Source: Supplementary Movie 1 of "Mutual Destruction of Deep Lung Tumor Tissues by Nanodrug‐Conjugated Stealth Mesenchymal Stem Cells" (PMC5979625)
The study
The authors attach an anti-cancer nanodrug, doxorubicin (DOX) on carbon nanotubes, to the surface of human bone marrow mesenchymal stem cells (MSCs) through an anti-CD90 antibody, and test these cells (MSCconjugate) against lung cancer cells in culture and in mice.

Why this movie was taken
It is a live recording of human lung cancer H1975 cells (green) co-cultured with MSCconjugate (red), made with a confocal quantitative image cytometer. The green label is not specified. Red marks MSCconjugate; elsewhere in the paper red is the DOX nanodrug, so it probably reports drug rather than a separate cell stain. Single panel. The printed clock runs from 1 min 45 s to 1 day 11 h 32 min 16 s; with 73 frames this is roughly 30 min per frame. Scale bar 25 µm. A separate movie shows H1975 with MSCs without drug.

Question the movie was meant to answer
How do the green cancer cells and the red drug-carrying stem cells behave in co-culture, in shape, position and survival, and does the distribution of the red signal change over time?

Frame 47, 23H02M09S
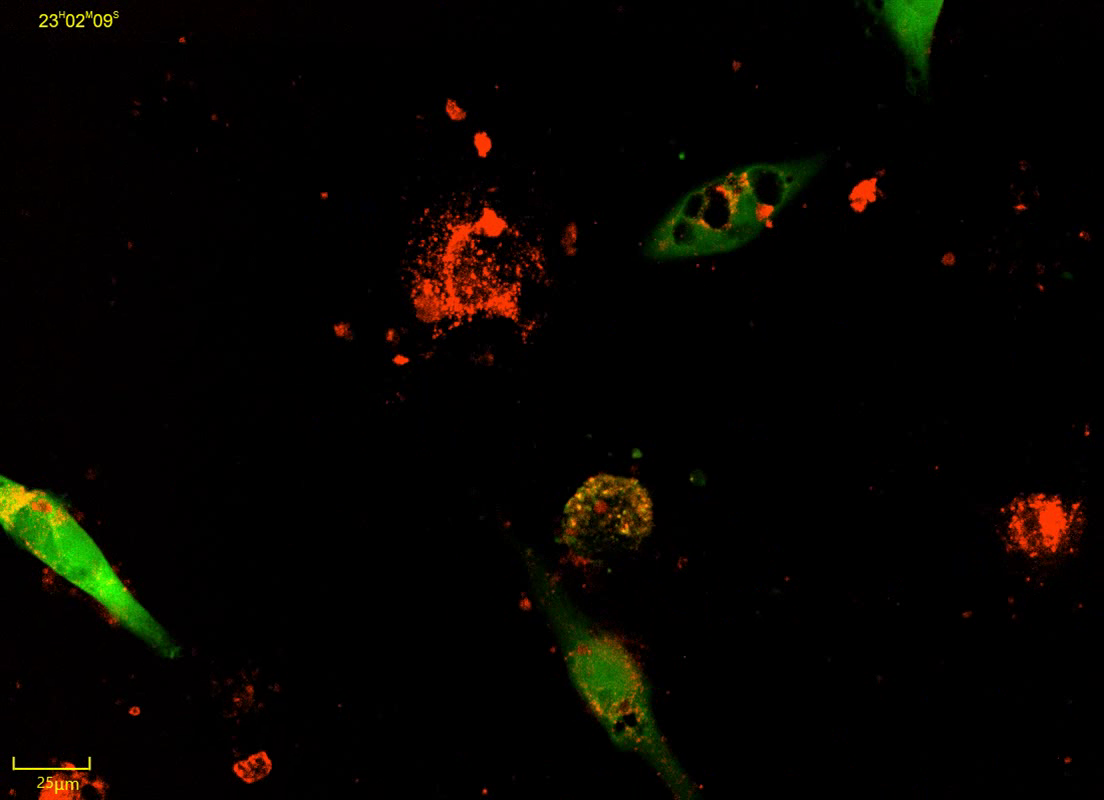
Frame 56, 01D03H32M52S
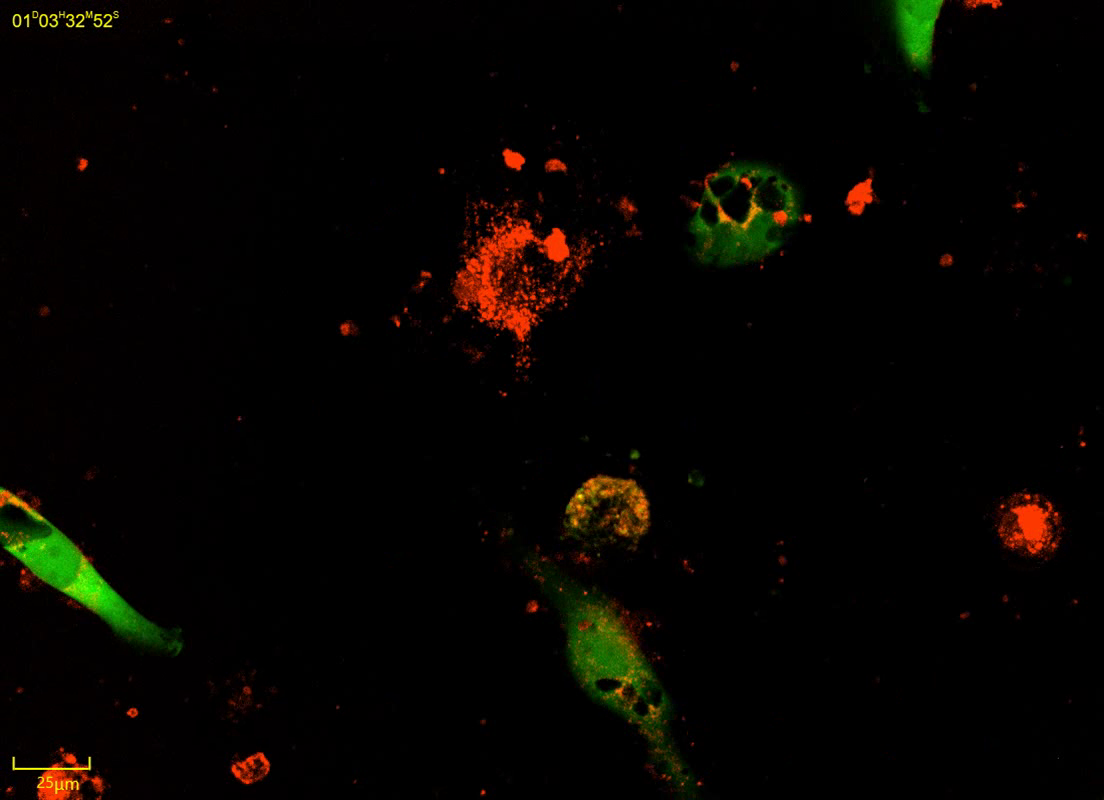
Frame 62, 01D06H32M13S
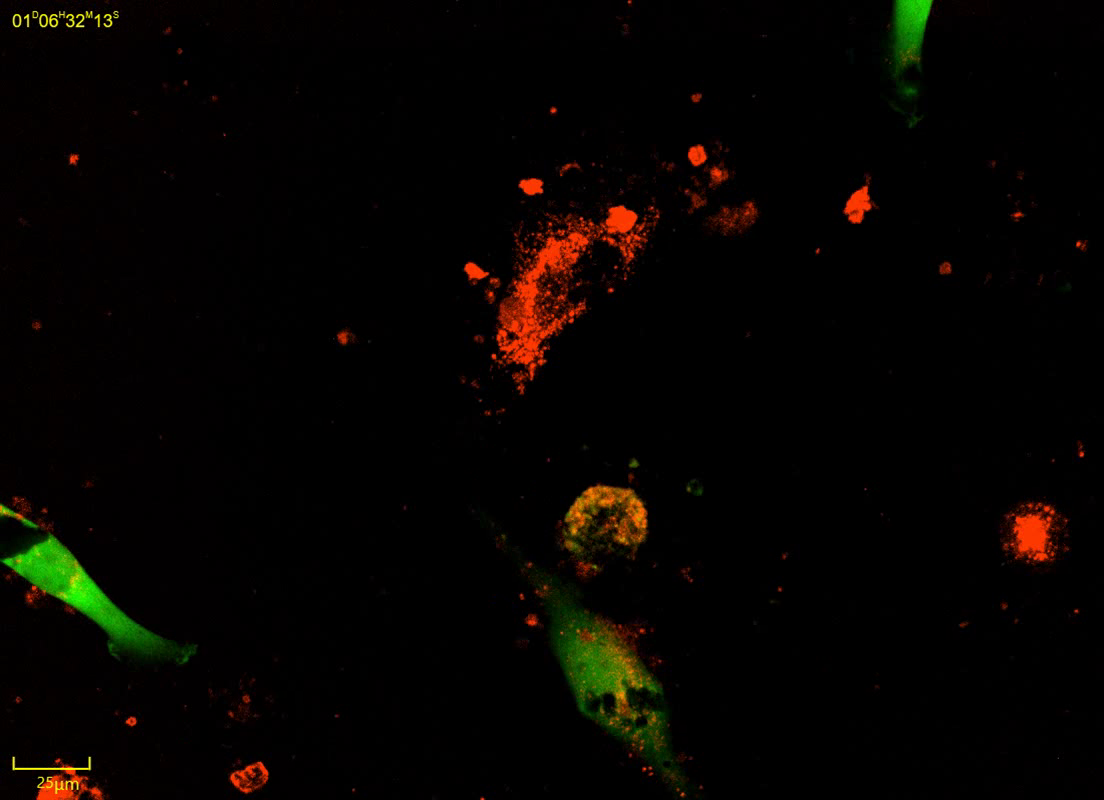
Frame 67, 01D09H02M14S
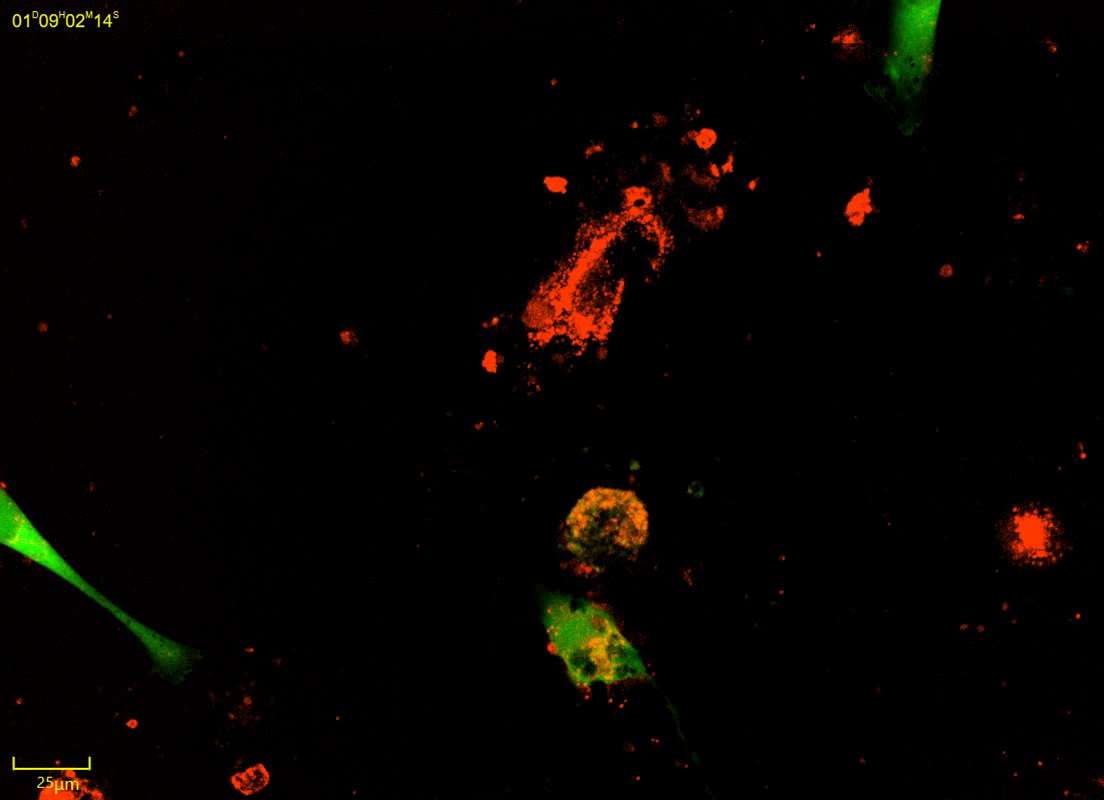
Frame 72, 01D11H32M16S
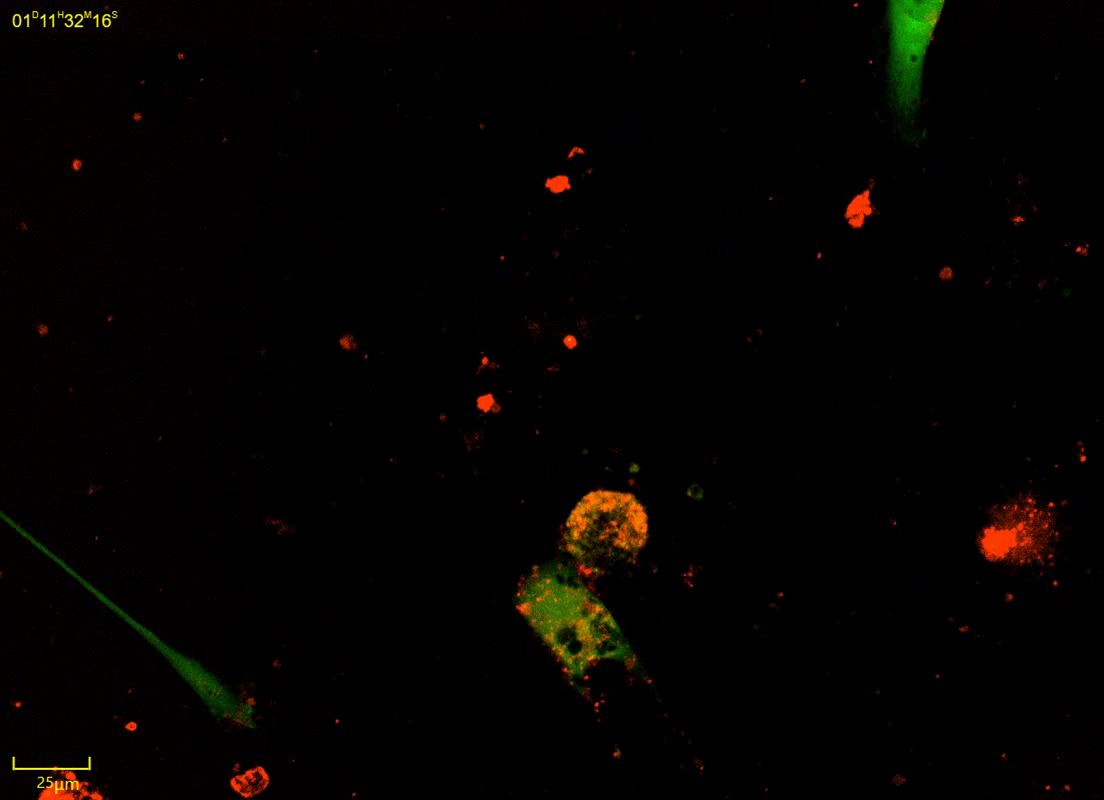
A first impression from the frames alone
The corpse seems to gain drug-channel signal for hours after it has lost its contents. Seen: just after label loss (frame 45) the ghost is a dim, sparse set of puncta with dark gaps. By frames 49-53 it is denser, and by frames 61-72 it looks bright and filled, at nearly constant size. Static debris nearby does not seem to brighten in step. My notes recorded only that the ghost kept its puncta. Inference: doxorubicin may come off the nanotubes and regain fluorescence, exposed membranes or other corpse material may soak up drug from the medium, or the remains may become autofluorescent or settle into the plane. If drug is involved, corpses would be a late sink or a secondary depot. The drug-rich, almost label-free body at the lower-left edge could be a second example.

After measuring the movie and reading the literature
Some dead cancer cells gain drug-coloured signal
In two of three burst cancer cells followed, the remains grew brighter in the drug colour for 8 to 12 hours, but small specks on the dish brightened too, so uptake of drug by the corpses is not proven.

The decisive control, a corpse in a culture without drug, is missing, and the control that could be run, static debris, came out mixed. What is seen is therefore firmer than what it means.

A GFP-labelled H1975 cell in Movie 1 blebs, swells and loses its GFP in one 30-minute step between frames 43 and 44, leaving a punctate ghost. In a registered mask its red signal is flat over frames 46-50 and then climbs about 58% by frames 69-72, with no trend in area. Pure red is drawn with about 22% green; after removing that, the green remnant gains only about 8% and its puncta fade. The new red also fills formerly dim areas. In Movie 2 a second lysed cancer cell brightens 2.4-fold in red with essentially no green. A third corpse, in Movie 1 beside an MSC, loses signal from 131k at frame 61 to 82k at frame 65 and is gone by frame 69, perhaps detached or cleared. So 2 of 3 followed corpses rose.

Against corpse-specific uptake, small stationary specks also brighten, by a median 1.5-fold in Movie 1 (n=21) and 2.1-fold in Movie 2 (n=26). In Movie 1 they do so mostly over frames 60-72, when the ghost rises too, though the ghost had already begun while they were flat. In Movie 2 corpse and specks step together (r=0.71). Three unsaturated mid-size static bodies stay about flat; larger ones are flat but clipped. Speck widths hardly change in Movie 1, so simple refocusing is not the obvious cause, but a field-wide change is not excluded (0.3).

My preferred reading, at 0.4, is continued adsorption of drug from the dish to permeabilised remains and other residues. Slow dequenching of drug already inside is the next biological rival (0.2): two red globules fade just after lysis. The identity of the red signal as doxorubicin, its source and any depot role are untested.

The paper's Fig. 5a shows the same ghost becoming more orange, without comment, and its last panel is dimmer, which disagrees with the movie. Fig. 6c and the passages read cover transfer before and during death; Supplementary Fig. 3 covers loading, release and quenching. The nearest opened paper, PMC8110618, shows a cyanine-labelled peptide binding cells that have lost membrane integrity. What is left as new is a time course on two corpses: an ordinary extension of a known kind.

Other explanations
1) Field-wide focus drift or acquisition change, 0.3. For: specks brighten in both movies, late in Movie 1 at the same time as the ghost; shared steps in Movie 2; slow stage drift of about 14 px. Against: ghost green nearly flat while red gains 58%; speck width hardly changes (2.81 to 2.71 px, Movie 1 only); outline stable; three mid-size bodies flat; ghost already rises at frames 47-59 when specks are flat.
2) Dequenching of drug already in the corpse, 0.2. For: red globules fade just after lysis; supplementary Fig. 3f labels reduced DOX readings as quenching. Against: total red is flat over frames 46-50 and gain relates weakly to early red; not excluded.
3) Drug delivered by contact with an MSC, 0.05: in Movie 2 a red body adjoins the corpse; MSC outlines are unlabelled.
4) Autofluorescence, 0.04: broad emission should raise green; red-only emission needs a drug-free corpse to exclude.
5) Bleed-through, compression or display scaling, 0.01: green falls or is absent while red rises.

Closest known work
Nearest opened: PMC8110618 (passages): a cyanine-labelled peptide binds proteins exposed in cells that lost membrane integrity. Same: dead cells as a sink for a small fluorescent molecule. Different: other dye, no time-lapse of single corpses seen, no doxorubicin. PMC5979625 (passages): same movie, drug transfer before and during death. PMC10927899 (passages): live imaging of doxorubicin uptake; it interfered with dead-cell stains; no corpse time courses in those passages. Abstracts only: PMC5056908, PMC9657689, PMC8584310 (doxorubicin on multiwalled nanotubes), PMC5815277 (quantum dots from MSCs to cancer cells). What is left as new: only a time course of drug-channel signal on two single corpses after lysis. Eight searches, titles and abstracts only, found no such report.

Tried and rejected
Fixed box: neighbouring live cell enters it. Apparent green gain: mostly display colour of red. Window-maximum speck tracking: biased upward, replaced by registered fixed apertures, which still rose. Lower-left body: clipped and flat. Movie 3 corpse search: events dominated by moving cells, not inspected one by one, no corpse curve. Not completed because scripts stopped with errors: live-cell red comparison, unmixing sweep, pre-lysis specks and background in Movie 2. No call was left to repeat them.

